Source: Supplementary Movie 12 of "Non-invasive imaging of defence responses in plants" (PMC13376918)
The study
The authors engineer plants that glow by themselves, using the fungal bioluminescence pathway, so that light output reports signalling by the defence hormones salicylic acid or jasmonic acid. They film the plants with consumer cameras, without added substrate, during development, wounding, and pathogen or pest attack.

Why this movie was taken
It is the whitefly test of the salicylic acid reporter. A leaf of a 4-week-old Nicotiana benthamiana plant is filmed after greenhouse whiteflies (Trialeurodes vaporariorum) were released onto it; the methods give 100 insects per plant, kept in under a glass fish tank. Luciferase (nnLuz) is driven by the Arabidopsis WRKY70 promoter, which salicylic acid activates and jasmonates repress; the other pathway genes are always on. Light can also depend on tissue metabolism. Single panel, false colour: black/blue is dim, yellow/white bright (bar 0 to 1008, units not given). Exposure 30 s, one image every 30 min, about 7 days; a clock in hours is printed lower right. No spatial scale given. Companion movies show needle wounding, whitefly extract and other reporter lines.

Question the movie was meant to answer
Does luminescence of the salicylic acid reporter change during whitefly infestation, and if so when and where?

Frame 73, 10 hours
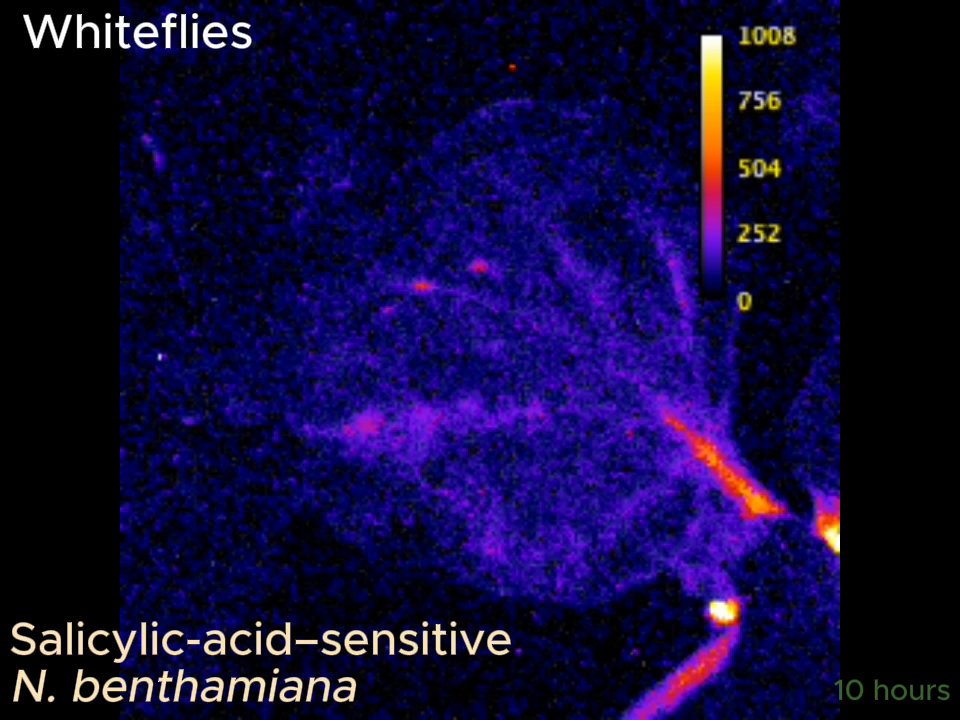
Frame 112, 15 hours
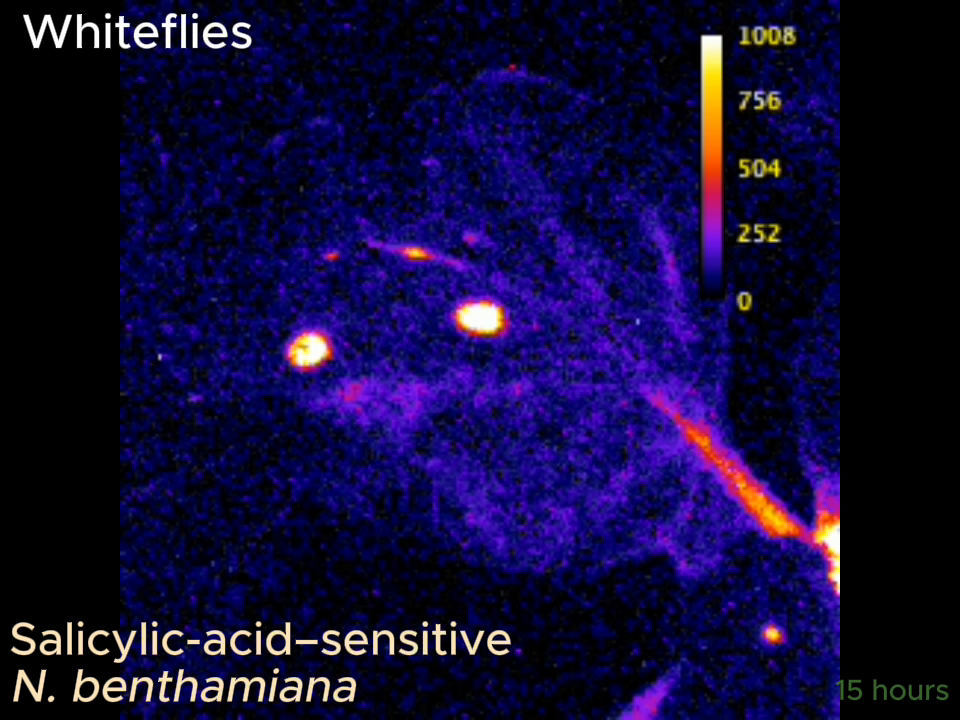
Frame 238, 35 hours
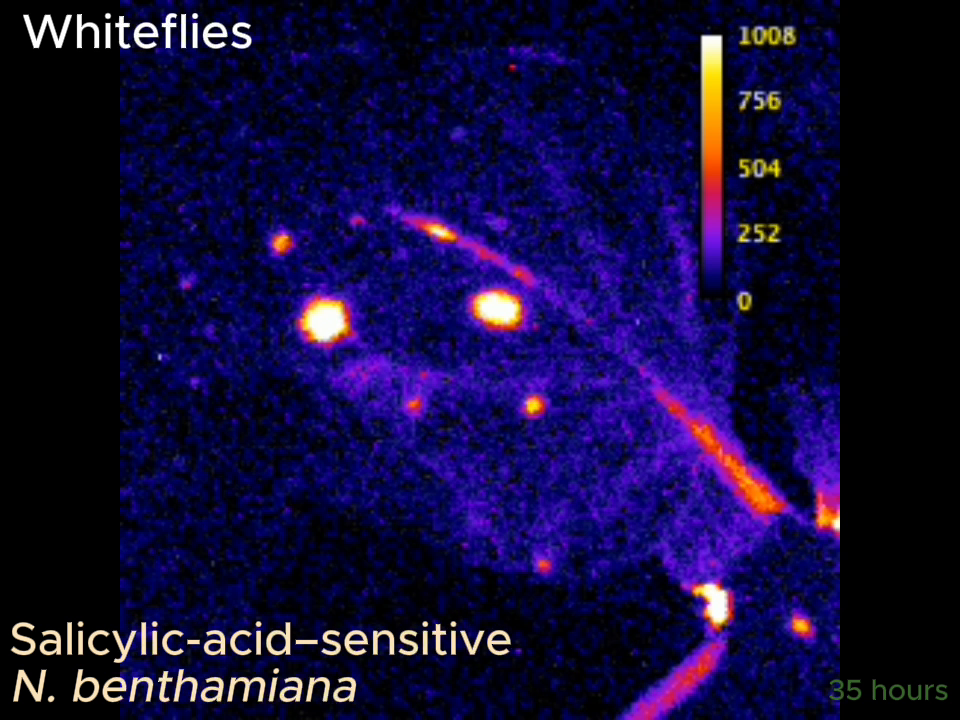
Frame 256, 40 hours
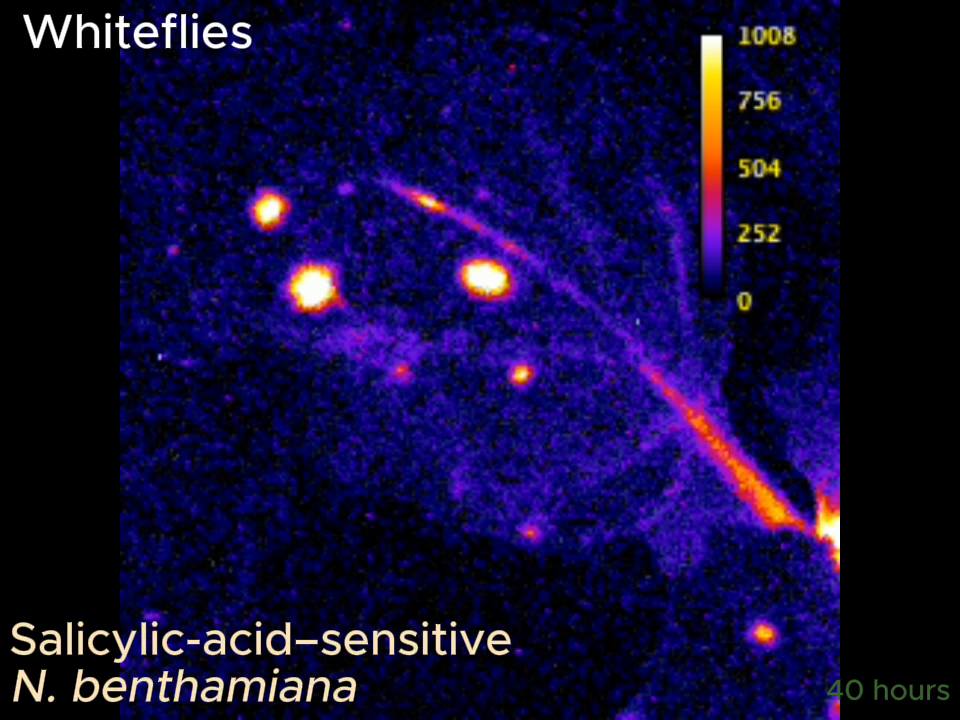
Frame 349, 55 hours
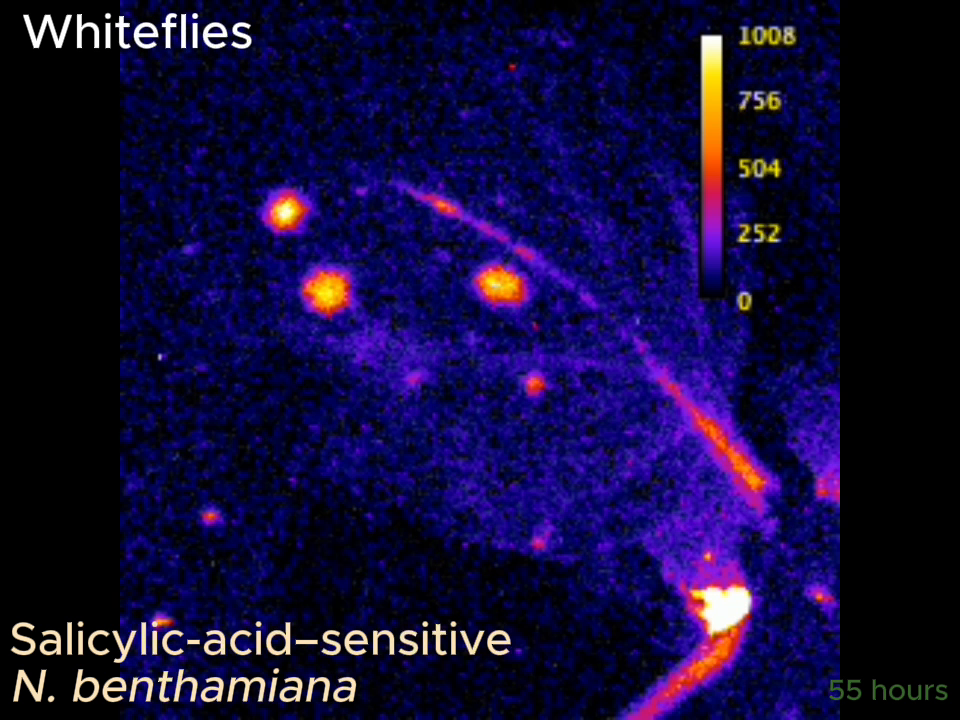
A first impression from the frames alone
New foci seem to start in daily bursts, sometimes on different tissues together. Seen: many onsets fall into groups at about 10-15 h (two strong sites, with a spot below the blade by 15 h), 35-40 h (distal-edge site), 60-70 h (side-vein site, its distal neighbour, the focus beyond the midrib, the focus near the petiole), 90-95 h (partner of the lower-blade focus) and 115-125 h (foci beyond the midrib, third lower-blade focus). The groups are about a day apart. Known: in Arabidopsis the clock influences salicylic acid synthesis, and whiteflies are day-active. Inference: either the plant gates when an attack can ignite WRKY70 output, or insects move and probe at set times. The lower-blade focus near 20 h falls outside the pattern, there are few events, and the clock label moves in 5 h steps, so chance is possible.

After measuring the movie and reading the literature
No daily rhythm detected in whitefly-triggered light spots
In one infested plant, 8 of 15 timed glowing spots start in a drawn-out wave from about 11 to 26 hours and the other 7 are scattered from 37 to 94 hours, with no daily rhythm detectable.

The question is whether new salicylic acid reporter foci on a whitefly-infested leaf ignite in daily bursts, as a plant clock or the insects' day might impose. The decisive tests cannot be run here: there is one infested plant of this reporter, no light schedule, no visible insects, and no extract given at different times of day. What can be tested is whether the onsets carry a daily phase.

The movie holds 336 distinct images, three frames each, so onsets can be dated to 30 minutes. I inverted the colour scale, followed foci as the leaf moved, and dated when each rose above local background, checking by eye.

The foci are real, move with the leaf and grow from background within hours. Of 15 timed onsets, 8 form a drawn-out wave from 11 to 25.5 h with gaps of 0.5 to 3.5 h. The other 7 fall at 37.5, 47.5, 59.5, about 60, 67, 70 and about 94 h. Eight of 15 lie inside the reader's windows and 7 outside, two by half an hour. The 115 to 125 h group overlaps an abrupt shift of the plant and cannot be counted. Two petiole-side onsets coincide with leaf movement.

No daily phase was detected: R 0.35 at 24 h, p 0.19 to 0.23; leaf movement as clock gave p 0.29. A strict gate of 12 h or less would have been detected in at least 98% of simulations; partial gating was not simulated and remains open.

An induction delay is the simpler account of the early wave. In the extract movie, treated once at the start, 13 automatic tracks above a contrast of 200 begin at 7 to 13.5 h, though these were not adjudicated singly. This does not settle the matter: a common start of unknown clock time fits delay and gating alike, the extract wave is narrower than the whitefly wave, and some extract-leaf spots were lit at time zero. In sampled frames, constitutive and jasmonate reporters under whiteflies lack comparable foci; the needle-only leaf has weak spots.

The paper reports the spots, a 15 h start and an end about 135 h later, and shows this leaf at 0, 20 and 80 h; I found no rhythm analysis. Clock gating of salicylic acid output is known in Arabidopsis, so the idea was reasonable, but this movie does not support it. What is left is an onset list for one plant. The causes of the later onsets are untested.

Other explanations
1. Plant-clock gating of WRKY70 output, about 12%, mainly as weak or partial gating. For: CCA1 gates SA-induced PR1 in Arabidopsis (PMC12449264); the plant keeps moving over several days, with a weak autocorrelation peak near 27.5 h (r=0.37). Against: no phase concentration in 15 onsets (p=0.19-0.29). Not tested: extract at different times of day.
2. Timed insect movement or probing, about 15%. For: whiteflies are commonly described as day-active (background knowledge). Against: same failed phase test. Not tested: insects are not visible and no light schedule was found.
3. Unmasking by leaf movement or displacement as the main cause, about 6%; probable for a minority (115-125 h group, perhaps 2 of 15 timed onsets beside the petiole). Against: strong blade foci grow in place over 1-3 h.
4. Camera noise or display artefact, about 2%. Fixed hot pixels stay put; foci move with the leaf.

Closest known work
Nearest opened: PMC12449264 (passages read): in Arabidopsis CCA1 gates SA-induced PR1, stronger at dusk. Same idea of clock gating; differs in applied SA, transcript level, no whiteflies, no local foci.
PMC13376918 (source, opened): same movie; local spots and a 15 h start, no onset census.
PMC11593482 (opened, a check, passages read): whitefly eggs induce SA and NtWRKY70a in tobacco; no imaging of onsets, no time-of-day test. Eggs are a possible trigger of late foci.
PMC11581021 (abstract only): clock regulates responses to a caterpillar-derived peptide in cowpea.
PMC7824566 (abstract only): whitefly feeding and SA raise WRKY expression in tobacco.
Left as new: only a 30-min onset list for one plant, with a negative rhythm test. Three searches found no report of daily bursts of whitefly-induced foci.

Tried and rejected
Automatic blob linking over the whole frame: many vein and petiole fragments, used only as a guide. Backward tracker failed for the 94 h partner (jumped to its neighbour), returned the same peak for both halves of the paired site, and failed for two peripheral spots from bad seeds; the partner was timed by eye. Scanning 20-28 h, dropping the first wave, dropping two uncertain foci, merging neighbours and using leaf-movement phase all gave no significant concentration. Not run: partial-gate power, whole-leaf brightness rhythm, rhythm tests in the other movies.

